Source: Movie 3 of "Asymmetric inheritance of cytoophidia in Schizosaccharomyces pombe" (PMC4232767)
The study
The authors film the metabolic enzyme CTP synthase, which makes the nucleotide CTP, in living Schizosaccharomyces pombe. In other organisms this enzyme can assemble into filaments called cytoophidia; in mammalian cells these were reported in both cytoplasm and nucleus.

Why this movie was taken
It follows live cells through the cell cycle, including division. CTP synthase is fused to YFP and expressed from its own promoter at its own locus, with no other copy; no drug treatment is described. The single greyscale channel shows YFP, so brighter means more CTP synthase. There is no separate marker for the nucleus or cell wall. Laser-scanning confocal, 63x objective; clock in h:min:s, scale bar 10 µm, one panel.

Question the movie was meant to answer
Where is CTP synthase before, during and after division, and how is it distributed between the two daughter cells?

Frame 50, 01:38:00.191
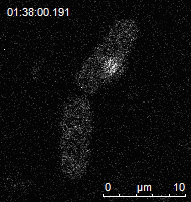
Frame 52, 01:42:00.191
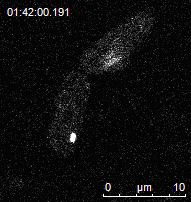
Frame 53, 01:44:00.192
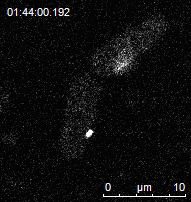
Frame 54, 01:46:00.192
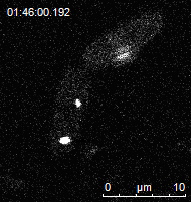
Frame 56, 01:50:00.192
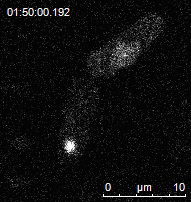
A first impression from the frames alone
The sister's soluble CTP synthase pool falls as concentrated filaments appear, about 45 minutes after the septum gap. Seen: the sister shows only diffuse enzyme from 54 to 98 min. A compact filament is present from 100 min and two are present at 106 min. My estimates put her pool at about 0.8 of its 98 min level at 102 min, 0.7 at 104, 0.65 at 106 and 0.55 at 120, while her visible width stays near 3.6 µm. The neighbour, under the same illumination, does not dim. Known: CTP synthase tetramers polymerise, so growing filaments should draw down free enzyme. Inference: the steep then slowing fall, starting when the first filament appears, looks like nucleation in an above-threshold pool followed by growth towards a new balance. If so, a daughter that received no visible assembly can rebuild one within a single cycle after a long lag. Capturing the onset and the matching pool loss in one cell, with the neighbour as an internal control, is the most informative event in the movie. The weakness is the single slice: a hidden filament could have entered focus while the cell tilted.

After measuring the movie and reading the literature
New enzyme filaments drain one daughter's free enzyme
In one filmed pair of yeast daughters, the one with no visible CTP synthase filament formed filaments about 46-50 minutes after the two halves separated, and within about 16 minutes her dissolved enzyme fell to roughly two fifths while her total fluorescence in the slice changed little and her sister's dissolved enzyme fell only slightly.

This rests on one onset in one daughter. Three-dimensional stacks, unsaturated detection and a second onset were not available, so the cause is untested.

Fission yeast usually leave the CTP synthase filament in one daughter. The question is what happens to dissolved enzyme in the other when she makes her own.

Seen: after the septum gap at 50-54 min the lower daughter shows only diffuse enzyme until a compact filament is visible at 100 min and two at 106. Her pool then falls to 0.76 of its earlier level at 102 min, 0.52 at 106 and about 0.40 from 116 min, with a time constant of 5.2 +/- 0.9 min. Her sister falls by 2-14%, depending on region.

Focus does not explain it: the fall is uniform along the cell and width is 3.56 um before and 3.52 just after. The light moves rather than vanishing: the pool loses about 30 thousand units, assemblies gain about 25 thousand despite saturation, and the in-slice total falls 6-9%. Nor was a large filament hidden. Compact signal was found in 0 of her 22 earlier frames, while the same test found it in 13 of 22 in her sister, whose longest gap was 3 frames. In Movie 1 the pool reads the same with the filament in or out of the slice (22.6 vs 22.3). I judge uptake of her own free enzyme about 87% likely in this cell.

Spontaneous nucleation of an over-full pool is only inferred. Several measurements count against it or weaken it. Her climb before onset tracks width (rho 0.73), so part is focus. The sister keeps a pool near 24 with assemblies in 17 of 17 frames, so one threshold does not fit both. Her late pool also drops when more assembly is in the slice (rho -0.67), which could be exchange or a focus effect. A small inherited seed, or a metabolic or cell-cycle trigger, fits equally well.

No other movie has an onset. In s4 the one filament-free sister never assembles and her pool stays at 24-26, a single negative control.

The paper already reports the event: Fig. 6 shows this pair, filament-free for about 50 min before de novo formation, without measuring the pool. Figs 3-6 and S3 were viewed. A polymerisation threshold is known for bacterial CtpS, and the reverse exchange for IMPDH in HeLa cells. What is left as new is the pool-loss time course in one untreated daughter.

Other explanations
(1) A large filament hidden until it drifted into the slice: about 3%. Against: 0 of 22 frames versus a longest gap of 3 frames in the sister, and it would not drain the pool. A small inherited seed that later grows: about 20%, not excluded and compatible with depletion. (2) Sinking or tilting out of the slice: about 7%. For: the pair reorients, width falls about 4% late, pool and focus are linked before onset. Against: width unchanged in the steep phase, uniform fall, near-conserved total, sharp filaments in the slice. (3) Bleaching or display change: <2%; background and sister do not follow. (4) Degradation with coincident filament: about 3%; total falls 6-9%. (5) A metabolic or cell-cycle trigger lowering the threshold, instead of concentration-driven nucleation: about 45%; a rival to the mechanism, not to the depletion; untested.

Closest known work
Nearest: PMC4232767 (opened, source): same cell and same de novo formation after about 50 min; no pool measurement. Left as new: the time course and size of the pool loss in that one cell, with the sister as control. PMC4126345 (passages opened): purified E. coli CtpS polymerises above about 1-2 uM with a modelled nucleation barrier near 9 kBT; same principle, not in a living daughter. PMC6220823 (passages opened): diffuse IMPDH rises as drug-induced filaments dissolve in 5 of 6 HeLa cells apparently analysed; the reverse exchange, other enzyme. PMC6868507 (passages opened): S. pombe CTPS goes diffuse on ice and reforms puncta within 5 min at 32 C; stress, no pool curve in the passages. PMC8641951 (passages opened): Ura7 foci form over about 30 min on starvation in budding yeast. PMC11432714, PMC10779087, PMC6292696, PMC6779450 (passages opened): other S. pombe cytoophidium work; no pool-loss curve in the passages read.

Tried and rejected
Focus loss, display or bleaching change, region choice, hidden large filament, pool reading biased by the filament being in the slice (rejected in Movie 1, not in the late sister). One shared critical concentration rejected: sister pool stays near 24. The sister's pool rise at frames 26-30 (21 to 31) as her filament left the slice resembles the reverse exchange but is confounded by focus, as is the mother's rise from 12-15 to 16-18 at frames 13-19 when little assembly was in the slice. Within the lower cell after frame 56, pool and in-slice assembly are not significantly related (rho -0.38, p 0.22). Automatic masks are rough: frame 60 includes debris, and late lower masks shrink.

